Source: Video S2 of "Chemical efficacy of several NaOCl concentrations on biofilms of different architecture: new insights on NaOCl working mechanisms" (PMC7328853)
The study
The authors grow dual-species oral biofilms of Streptococcus oralis J22 and Actinomyces naeslundii T14V-J1 on saliva-coated hydroxyapatite discs, expose them to buffer or to 2, 5 or 10% sodium hypochlorite (NaOCl, a root canal irrigant), and examine the biofilms by several methods.

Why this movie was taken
It is one of four recordings (buffer, 2, 5 and 10%) of biofilm during gentle continuous flow; this is 2% NaOCl. The biofilm was grown for four days in a constant depth film fermenter, and its disc was set in a parallel plate flow chamber. Flow is from right to left at 3.33 mL per min. Single panel, greyscale optical coherence tomography, seen in cross-section; no dyes, brightness is the scattered light signal. Field of view 4.5 mm; a scale bar is at lower right, its label hard to read. The recording covers 60 s, played at 2x; the stated 0.4 image/s does not match the 338 frames, so frame spacing is uncertain.

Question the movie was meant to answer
How does the biofilm behave over time while 2% NaOCl flows over it, and what changes, if any, occur, where and when?

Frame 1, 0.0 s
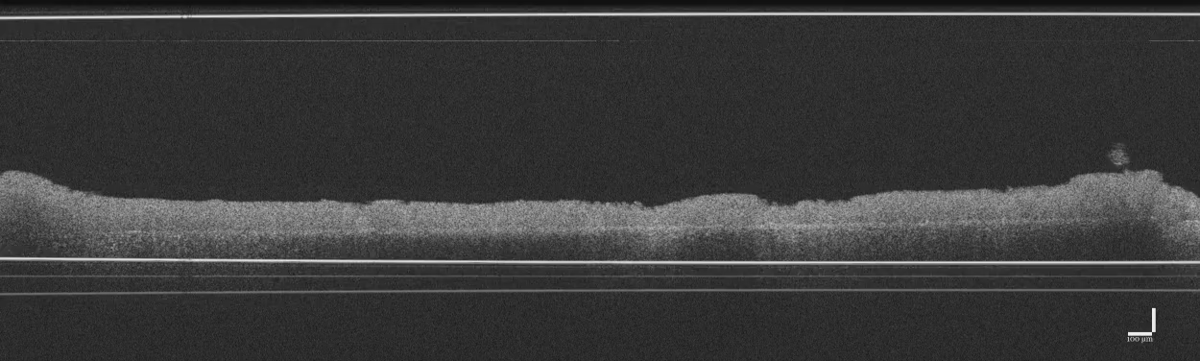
This is a four-day oral biofilm in which two early colonisers of teeth, *Streptococcus oralis* and *Actinomyces naeslundii*, live packed in a self-made matrix on saliva-coated hydroxyapatite, a stand-in for tooth mineral. In general, salivary proteins give the bacteria attachment sites, coaggregation binds the two species together, and matrix polymers make the layer viscoelastic, so it resists gentle flow. Growth in a constant depth film fermenter, where a scraper limits thickness, typically gives a dense, compact biofilm that reagents enter slowly.

The experiment tests that resistance chemically. Hypochlorite oxidises and chlorinates proteins and attacks matrix polymers, but organic material consumes it, so its action should begin at the exposed surface and move inward only as fast as fresh oxidant is supplied.

For now the biofilm is a continuous layer, roughly 120 µm deep, about 80–90 µm in its shallow dips and up to about 200 µm at its ends. It rests on the disc surface, the faint straight line inside the bright band; the darker zone beneath is the disc, dimmed because the dense biofilm scatters light before it gets there. Scattering is strong and fairly even through the layer. A small clump sits in the fluid just above the upstream end, either loose or tethered out of plane. No bubbles or gaps are evident, and the frame cannot show whether NaOCl has arrived.

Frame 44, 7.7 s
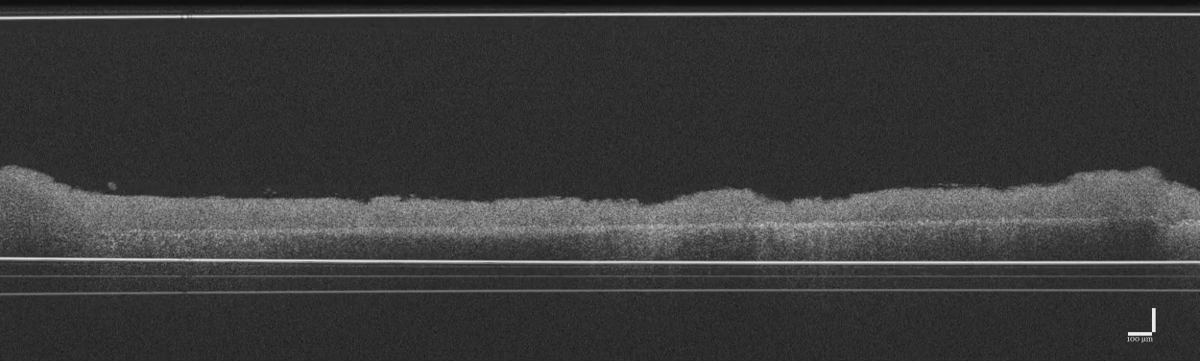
The biofilm stays anchored as one continuous layer, but hypochlorite is probably already acting on it. The layer begins to scatter less, by roughly 8% near its surface by 7.7 s, while the disc beneath brightens because more light gets through. The buffer recording at the same flow rate shows no such dimming, so loss of scattering cells or matrix is more likely than an effect of flow.

The top surface rises by about 15 µm along much of the layer, but the disc surface also rises by about 6 µm, leaving a real thickening of roughly 5–8 µm over the central and downstream parts. This is probably early swelling as oxidation loosens matrix crosslinks and water enters; slight swelling under 2% NaOCl was reported for the same two species on dentine (PMC9325035).

Small loose pieces pass along the surface. The clump over the upstream end is gone in the next frame, which favours loose over tethered, although leaving the section plane would look the same. Other specks never persist in place and leave no matching pits, so they are probably weakly held surface cells or clusters carried by the flow; small gas bubbles could also scatter this way. The surface relief itself does not yet move.

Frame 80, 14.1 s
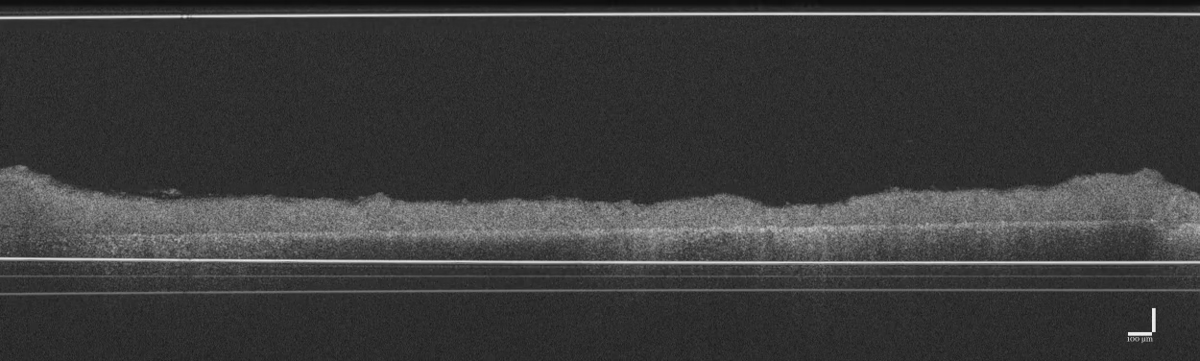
The biofilm is being altered from its surface inward, swells slightly and begins to creep. By 14.1 s the uppermost 10–30 µm scatters roughly 20–30% less than at the start, whereas the base dims by only about 5–10%. This is a diffuse reaction front, as expected if organic material near the surface uses up the oxidant first. In related static tests with 2% NaOCl, a dimmer upper layer was the one that detached easily (PMC7328852).

The disc surface sinks by about 16 µm while much of the biofilm top does not follow, so the downstream layer thickens from roughly 135 to 149 µm, probably by taking up water as crosslinks break. The central mound and the small hump farther downstream both shift about 30–50 µm with the flow, while the upstream end does not move. The upper matrix has therefore probably started to yield, since the buffer biofilm keeps its shape under the same flow.

Small projections on the mound's upstream shoulder and in the adjoining trough disappear, and the trough becomes smoother; exposed, oxidised matrix would fail there first. Loose pieces appear above the upstream half at 8.7 s, over the mound at 9.8 s, and downstream at 14.1 s, but their sources cannot be traced. There is no bulk detachment.

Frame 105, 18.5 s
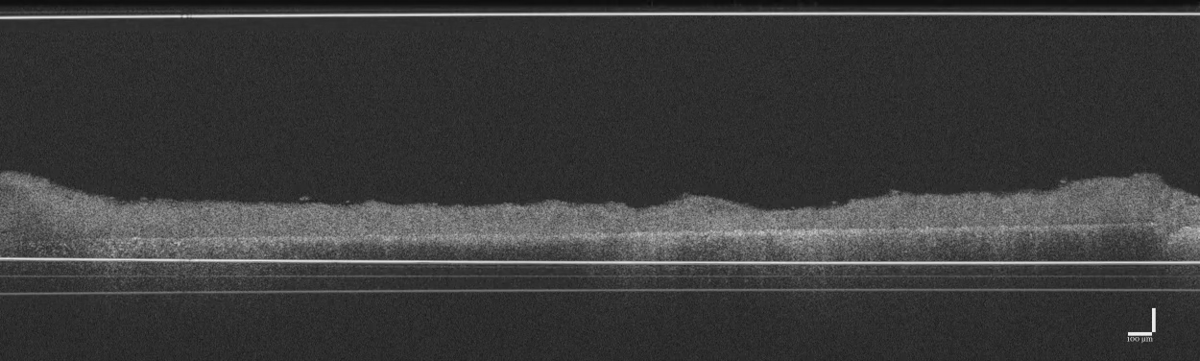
The biofilm stays anchored but yields to the flow faster. The central mound's crest moves downstream by roughly 120 µm, about half of this in the last 1.5 s, and the small hump farther downstream shifts about 40 µm, while the upstream end holds its position. The mound leans: its upstream slope moves only about 40 µm and so lengthens, and its downstream face steepens. Because the biofilm beneath the new crest thickens, erosion of the upstream face cannot be the whole explanation. Oxidised matrix has probably lost crosslinks, letting the upper cells creep under shear; gradual movement in one direction at several sites makes a change of section plane less likely.

Shedding remains minor: pieces pass close to the surface, and a small cap on the downstream mound disappears by 18.5 s. At 14.8 s a raised object casts a shadow through the layer, then is gone, leaving no pit. A persistent bright spot on the upstream shoulder also casts a faint shadow until 17.8 s. Both could be dense clusters or gas bubbles.

The surface sinks together with the disc, and the layer's thickness barely changes, so that lowering is disc movement rather than thinning.

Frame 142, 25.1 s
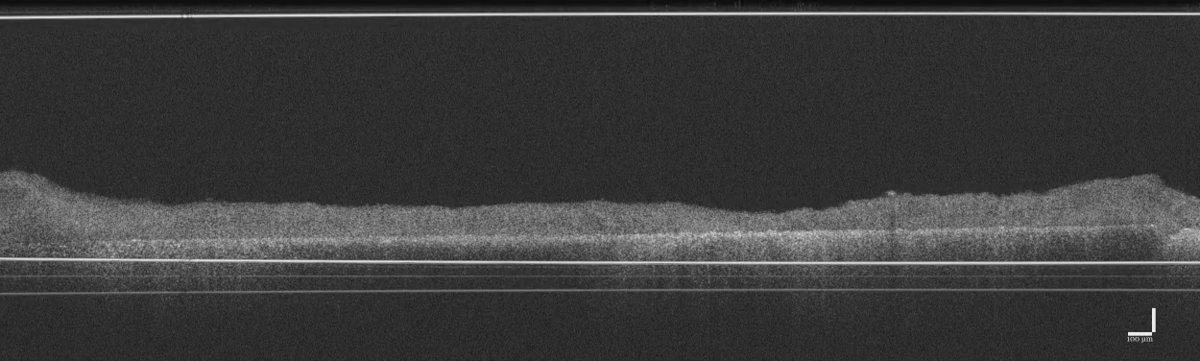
The biofilm continues to yield while staying attached: the central mound collapses into a broad, low swell. Its crest loses roughly 20–25 µm of height, mostly between 18.9 and 21.7 s, while the disc sinks only slightly. The notch just downstream fills over the same period, so the cells probably spread downstream as a softened mass, although some may also have been eroded or moved out of plane. A small surface hump farther downstream accelerates and travels more than 500 µm with the flow. Such creep fits viscous flow of a matrix losing its crosslinks, and the buffer biofilm shows none at the same flow rate, so shear alone is an unlikely cause.

The upstream end holds its shape apart from losing a small projection. Loose pieces pass over the trough without leaving matching pits.

By 24.0 s the bright spot on the upstream shoulder again casts a shadow. Its return at the same place suggests a gas bubble forming there, or a repeatedly snagged cluster.

The alteration is moving deeper. The uppermost biofilm now scatters about a quarter to a third less than at the start, and the middle of the layer has dimmed too. The upstream end dims with little change in thickness, so the loss is not just thinning.

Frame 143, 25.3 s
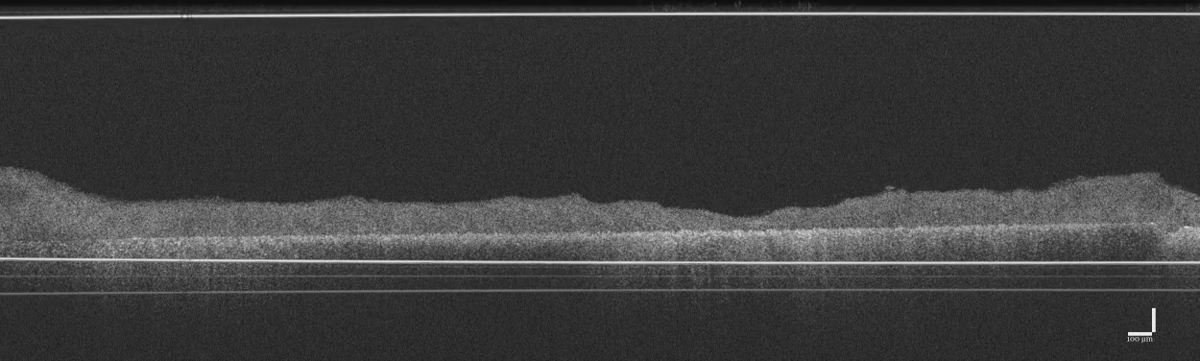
The biofilm does not rearrange within one frame step; the recording almost certainly skips some time here. Across this single step the biofilm loses scatter, the disc beneath brightens about twenty times more than in a usual step, and the disc surface shifts by about 8 µm after moving almost imperceptibly between frames. The whole surface relief changes at once. The 5% NaOCl recording contains similar whole-field breaks, whereas the buffer recording shows none.

What the step does show is where the biofilm has gone in the unseen interval. The downstream half, smooth before, now carries separate humps: one stands about 30 µm higher, and another swell has sharpened into a small crest. The central trough lies roughly 100 µm farther downstream and is thinner, at about 55 µm at its lowest, while the upstream end and the bright spot on its shoulder are almost in place. Softened upper biofilm has probably gone on creeping and bunching under shear over an attached base, as it was doing before. The continued dimming says the oxidation also went on.

How fast the humps formed, and whether pieces left meanwhile, cannot be judged. The layer is still continuous.

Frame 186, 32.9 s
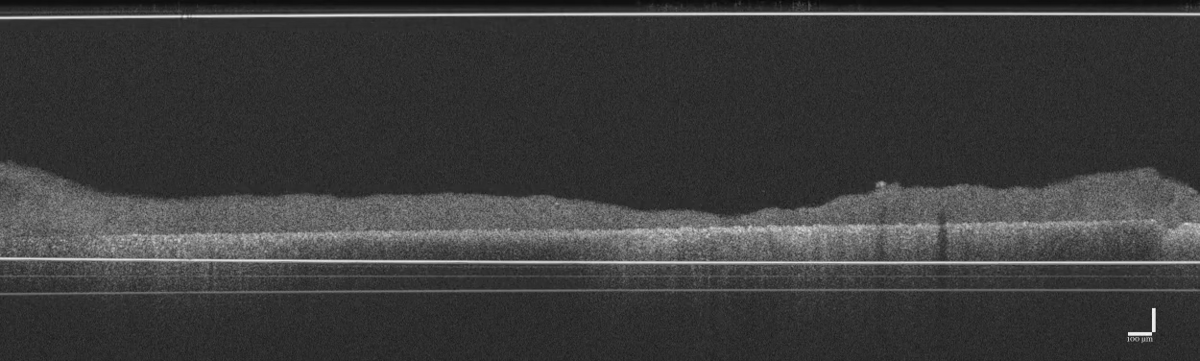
The softened surface of the biofilm is now flowing over an anchored base and starts to tear off in places. Two humps on the downstream half move downstream by roughly 350 µm between 26.5 and 27.8 s, accelerating, while the disc stays nearly fixed and the bright spot on the upstream shoulder barely drifts. The leading hump then lifts into a ragged clump with strands, slides onto the downstream mound by 28.3 s and is gone by 28.7 s; the hump behind it flattens and the surface is smooth by 29.2 s. Another ragged clump crosses the downstream mound at 31.0 s. Oxidised matrix that has lost its crosslinks could move this way; the buffer biofilm does not deform at this flow rate, so shear alone is unlikely.

The layer thins between the central swell and the trough, to about 50 µm at its thinnest, and stays thick farther downstream, which suggests redistribution. A small hump at 31.7 s disappears by 32.9 s, leaving no deep scar. The base of the layer now scatters almost as weakly as the top, so the alteration has probably reached the disc.

A narrow new shadow appears within the upstream plateau by 32.9 s, beside the bright spot's renewed shadow; gas forming inside the layer or a dense cluster could cause it.

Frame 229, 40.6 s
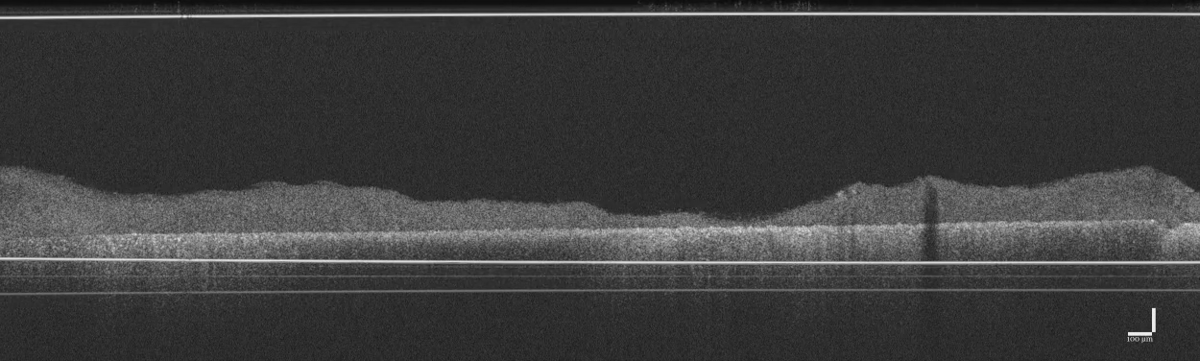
A gas pocket is probably growing inside the upstream biofilm, where the narrow shadow widens, extends up from mid-layer to just under the surface, and lies beneath a new dome about 35 µm high by 40.6 s. Gas bubbles produced by NaOCl reacting with biofilm have been described in this species pair, with few at 2% (PMC9325035), and in the 10% recording of this series resolved round bubbles cast shadows of the same kind. Oxidant has therefore probably penetrated here. The bubble itself is not resolved; a dense cluster moving into the section could also cast this shadow, but would explain the doming less simply.

The softened layer keeps creeping. The gas site drifts roughly 50 µm downstream and the bright shoulder spot about 100 µm, while the disc and the crest at the upstream end stay put. Clumps collect around that spot at 36.7–38.1 s, then settle into the surface or leave, and the shoulder becomes a smooth ramp. Downstream, the biofilm gathers into stepped swells, one about 45 µm higher, while the trough behind them thins from roughly 65 to 40 µm, so the swells are probably fed from there. There is no bulk detachment.

Correction: the spot's drift with the surface favours an attached cluster over a bubble at a fixed site.

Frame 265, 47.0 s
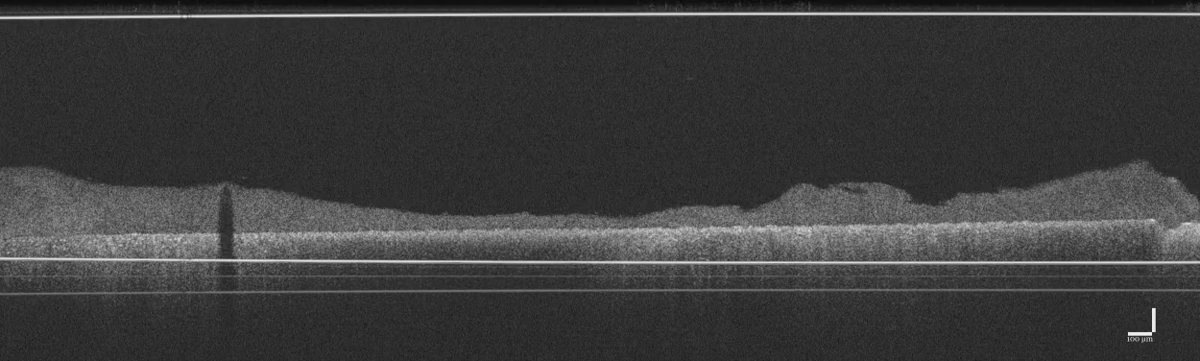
The upstream biofilm vents its gas pocket. The shadow widens and the dome rises another 30 µm or so by 42.7 s, leaving a dark cavity under a thin shell of biofilm. The shell opens at 43.6 s; at 43.8 s the dome has collapsed and an arched object hangs in the fluid above, with the shadow now beneath it. It is gone in the next frame, and the surface closes over without a crater. A bright, shadow-casting object then drifts downstream just below the chamber roof at 45.2–46.3 s, as a freed bubble would, though it need not be the same one. The closing surface shows how soft the matrix is.

Downstream, a tall swell glides more than 1 mm with the flow and leaves the field by about 44.5 s, and the central layer thins by roughly 40 µm while the former trough fills slightly. By 46.6 s a narrow new shadow marks another probable gas site.

The upstream plateau keeps its front almost in place until 46.8 s. At 47.0 s the whole surface differs at once, which is best read as another gap in the recording. After it, the plateau lies roughly 150 µm downstream, a notch roughly halves the layer behind it, a dark cleft runs under its surface, and the new gas shadow is wider beneath a small peak. Cohesion has probably failed under shear, perhaps aided by gas, in the unseen interval.

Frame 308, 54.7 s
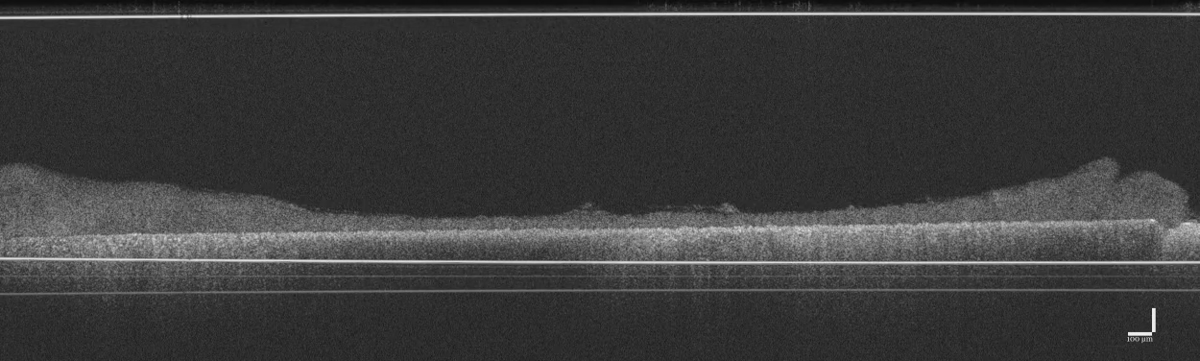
The biofilm now fails within itself: its softened upper part tears loose and slides away over a base that stays attached. The undercut upstream plateau bunches into a mound by 48.2 s. It probably then travels about 650 µm downstream by 49.5 s and over 1 mm more by 50.9 s, when a blunt mass lies over the downstream biofilm with dark gaps beneath it. By 52.2 s this mass is gone, so it has probably been swept out of the field.

A second, curled flap lifts at 50.9 s, and a rounded clump with a filament passes at 53.4 s. Filaments and curled edges suggest matrix still cohesive enough to stretch and roll. Where the plateau stood, roughly 160 µm falls to about 60 µm, with no bare disc, so adhesion outlasts cohesion. Oxidant consumed nearer the surface could explain that.

The downstream shadow vanishes by 48.2 s without a crater, as if gas escaped. By 54.7 s the long-stable upstream crest has shifted about 130 µm and split by a notch, perhaps the next piece to fail.

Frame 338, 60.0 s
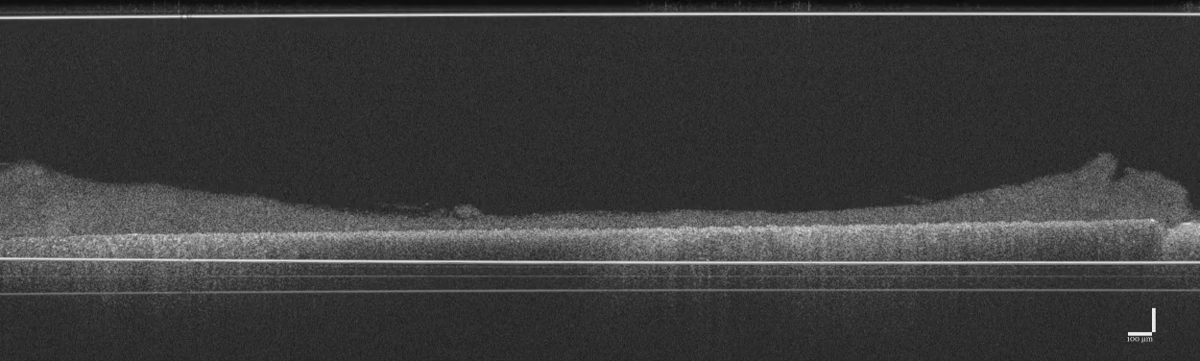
The biofilm is now shedding in small pieces rather than large slabs, and its thin base still covers the disc. One clump crosses the thinned centre at a steady 130 µm or so per frame and is lost on the downstream slope by 57.5 s. A second starts at a similar speed, then brakes from about 56.7 s to a few micrometres per frame and rests by 60.0 s. Free debris would not brake like this, so it has probably snagged on the sticky base or is held by an unseen matrix tether. Its visible strands stream about 300–400 µm downstream, so they are drawn out by the flow rather than holding it back. A fine strand on the upstream slope also stays put.

The split upstream crest narrows into a knob and its notch opens, but it does not detach by the end, so my suggestion that it would fail next is not borne out.

About 55–60 µm remains centrally, with thicker ends. Removal is therefore patchy and mainly cohesive. The buffer recording shows no deformation or loss at the same flow rate, so hypochlorite, with shear supplying the force, is the likely cause. Whether the remaining cells are alive cannot be seen.

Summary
*Streptococcus oralis* and *Actinomyces naeslundii* form a matrix-bound layer on saliva-coated hydroxyapatite. In general, the matrix gives the layer cohesion, salivary proteins help anchor it, and hypochlorite attacks both while organic material consumes it.

The biofilm starts as a continuous layer, roughly 120 µm deep over much of the disc (0.0 s). Its scattering falls from the first seconds, at the surface before the base, and the layer swells slightly. Surface features begin to creep downstream at about 8–14 s; the central mound leans by 18.5 s and flattens by about 21.7 s. Humps travel downstream at 26.5–27.8 s while the disc stays still, and one tears off as a clump. A probable gas pocket grows upstream from 32.9 s and vents near 43.8 s. The upstream plateau has shifted and is split by a cleft at 47.0 s, then slides away over the base and leaves by about 51.6 s. Smaller clumps follow, one resting on the base with strands streaming downstream at 60.0 s.

About 55–60 µm remains centrally, with thicker ends. Cohesion has failed before adhesion. Oxidation of the matrix is the probable cause, with shear supplying the force.

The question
Biofilm under 2% NaOCl first dims and swells, then creeps, forms probable gas pockets, and finally fails within itself. Mean thickness in the section rises from about 128 to 145 µm (40.6 s), then falls to about 118 µm. Loss is greatest over the centre and former upstream plateau, mainly after 41 s; no bare disc appears (60.0 s). Downstream the layer ends thicker than it began, so material was redistributed or swelled.

The buffer biofilm at the same flow rate keeps its shape and brightness, with no loss or bubbles, so shear alone is an unlikely cause. The 5% recording also shows dimming and creep, but ends with most of the disc nearly bare; the 10% recording shows many resolved bubbles. Each is a single sample. Time is almost certainly missing just before 25.3 s and again before 47.0 s, so the sudden changes there are not real speeds. NaOCl arrival is unmarked, one section misses sideways movement, and viability is invisible.

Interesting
1. The biofilm loses scattering from the top down. By 14.1 s the uppermost part has dimmed about 20–30% and the base about 5–10%; by about 33 s all depths are similarly dim. I missed this diffuse front at first. Oxidant may be lysing cells or dissolving matrix as it moves inward. Confidence is high for the dimming, moderate for the front, because a clearer top also lets more light reach the base. Test: fit depth-resolved attenuation, with live/dead and matrix staining.

2. Probable gas pockets lift and may weaken the biofilm: shadow and dome precede venting, and the 10% recording resolves bubbles above similar shadows. Confidence is fairly high for gas, low for its causing the plateau to fail, since that failure falls in unrecorded time. Test: image without gaps in 3D, compare degassed NaOCl, and identify the gas.

3. A thin base and strands survive at 2%, whereas little base survives at 5%. Dose and exposure may therefore matter more than a resistant base layer, though strong binding to salivary proteins could slow its loss. Confidence is high for the persistent base, low for why. Test: prolong exposure at 2%, vary the salivary coating, and label matrix components.

